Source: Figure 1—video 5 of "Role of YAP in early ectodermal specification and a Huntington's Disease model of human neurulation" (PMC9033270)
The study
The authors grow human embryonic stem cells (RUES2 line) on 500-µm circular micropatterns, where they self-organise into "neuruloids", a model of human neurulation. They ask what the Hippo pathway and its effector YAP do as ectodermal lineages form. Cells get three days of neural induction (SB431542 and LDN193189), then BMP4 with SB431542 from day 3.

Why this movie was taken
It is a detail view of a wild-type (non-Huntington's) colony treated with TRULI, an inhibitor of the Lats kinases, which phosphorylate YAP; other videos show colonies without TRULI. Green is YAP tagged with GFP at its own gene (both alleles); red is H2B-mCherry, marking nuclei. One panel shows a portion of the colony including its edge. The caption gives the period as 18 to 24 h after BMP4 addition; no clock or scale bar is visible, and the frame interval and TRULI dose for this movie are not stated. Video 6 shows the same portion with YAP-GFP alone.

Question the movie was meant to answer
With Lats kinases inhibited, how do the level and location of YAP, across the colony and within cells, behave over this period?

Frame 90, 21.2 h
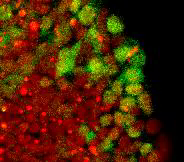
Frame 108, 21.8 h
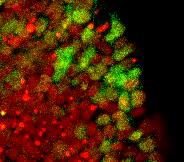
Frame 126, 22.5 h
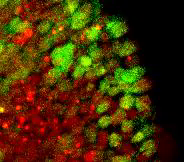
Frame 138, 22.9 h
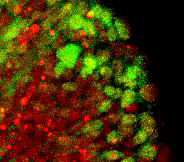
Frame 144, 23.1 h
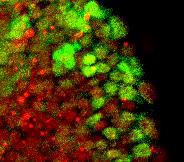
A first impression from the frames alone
YAP rises on one side of a sharp, nearly stationary border, suggesting a domain rather than a spreading wave. Frames: from about 21.2 h the YAP-positive upper interior meets the YAP-poor lower interior across only about one or two nuclei, just beneath the inner group, and the border lies in nearly the same place at 24.0 h although YAP above it keeps climbing. The curve of the margin suggests the colony centre lies beyond the lower interior, so much of the pattern may simply be radial. However, the positive zone looks deeper in the upper part than beside the lower margin. Inference: a competence boundary (BMP response, cell density, receptor access or early fate) sets where Lats inhibition can raise YAP.

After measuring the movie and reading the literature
YAP patch border appears early and barely spreads
In the one drug-treated colony filmed, the border between YAP-rich and YAP-poor cells does not spread inward while YAP climbs, but the difference was already there in the first two hours of filming after BMP4, and single untreated and Huntington's colonies also show uneven YAP depth, so a special response boundary is not shown.

The most useful test of a competence border, BMP signal and fate markers in this same colony, cannot be run from these files, and one control went against the persistent-map reading. I therefore keep a narrow claim: in one of one TRULI colony, the YAP-rich and YAP-poor territories differ from the first two hours imaged, and the border between them does not spread inward.

The clock is off. All 29 distinct images match, mirrored, successive images of the quadrant movie from 10 to 24 h, so the captioned 18-24 h is very probably wrong and frame 90 is about 17.5 h.

The border is real, but steadier and sharper in some places than others. Beneath the bright inner group it sits at row 71-78 in 9 of 9 fits, narrower than one nuclear spacing. The other two strips shift outward by about 1.5 spacings over the movie; one is sub-cell in 6 of 9 fits, the other in 2 of 9. Only 2 of 9 columns advance, by less than a spacing. YAP does not rise on one side only: 2.9-fold above, 1.7-fold below, 4.1-fold at the lower margin.

The difference is early. The upper region is 2.2 times brighter at 0.5-2 h and 4.4 times at the end, with similar H2B. Early residual maps correlate with late ones in 3 of 3 colonies (0.54-0.61), but beat the cross-colony control in only 2 of 3: TRULI and HD pass; WT does not (self 0.40, TRULI-to-WT 0.39). TRULI and WT maps also resemble each other (0.37-0.46), so framing or green shading may contribute. Angular depth differs more than twofold at 14.5-21 h, yet 7 of 8 angle bins are similarly deep by 21.5-24 h at the same threshold.

The best reading, at about even odds, is early unevenness amplified roughly in place within the ordinary edge response. A boundary of competence for Lats inhibition is neither shown nor excluded; the unequal rise is its only support, and uneven depth also occurs in the untreated colonies. Cause, lineage and the effect of TRULI are untested.

The paper reports the edge rise and its enhancement by TRULI as angle-averaged profiles; a colony in Fig 1B is lopsided before BMP4. I found no static border or early map in the passages read. The nearest other opened paper, PMC6778081, concerns edge-restricted BMP signalling, not YAP. Seven searches found no closer result. The next test is whole-colony YAP from day 2 to day 4 with pSMAD1/5 and TFAP2A in replicate colonies.

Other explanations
1. Competence boundary for Lats inhibition (the reader's inference), about 10%. For: unequal rise, 2.9x against 1.7x. Against: difference present at 0.5-2 h; uneven depth also in the untreated WT and HD colonies; no fate or signal marker. Not excluded.
2. Purely radial profile, about 15%. For: high edge, low centre; the paper's averages; 7 of 8 angle bins similarly deep by the end at threshold 35. Against: more than twofold depth difference at 14.5-21 h; loose circle fit.
3. Optics, framing, focus or thickness, about 20%. For: TRULI and WT residual maps alike (0.37-0.46); WT self no better than cross (0.40 against 0.39); lower red contrast below (0.196 against 0.244); display zeros 6-34% inside colonies. Against: similar H2B both sides; late red cross-movie correlations -0.25 to 0.05; sub-cell border in 9 of 9 fits beside the bright group.
4. Inward-spreading wave, under 5%: 2 of 9 columns advance, by less than one nuclear spacing.
5. Density sets YAP: 2.95 against 3.43 nuclear peaks per 1000 px, the expected direction but small, and layering is not resolved.

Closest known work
PMC9033270 (opened): nearest; same system, radial YAP rise and TRULI enhancement. What is left: an uneven, non-averaged map followed over time, and the early origin of this border, in one TRULI colony. PMC6778081 (opened, passages): basolateral BMP receptors in hESCs and edge-inward BMP signalling in the mouse epiblast even under uniform ligand; same kind of edge restriction, no YAP and no patches. Not opened, abstract only: PMC8767199 (live YAP in mouse embryos), PMC13759244 (variability among gastruloids), PMC8789905 (Nodal relay in gastruloids, the contrasting spreading case).

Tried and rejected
Inward wave: not supported (2 of 9 columns advance, under one nuclear spacing). 18-24 h time base: rejected by 29 of 29 ordered matches. One-sided rise: rejected (lower interior 1.7x, lower margin 4.1x). Uniformly sharp border: rejected. My earlier wording that it is sharp only beside the bright group: withdrawn, since the far-left strip is sub-cell in 6 of 9 fits. My earlier wording that all three colonies alike show a colony-specific persistent map: withdrawn, since WT fails the cross-colony control. Red intensity as cause: weak residual correlation, 0.16-0.36. Shared optics: not excluded. First registration (r 0.81-0.84) was limited because the detail extends beyond the quadrant crop; redone with margins. The green threshold of 35 jumps when single bright cells cross it (5 degrees: 54 um, then 150 um).

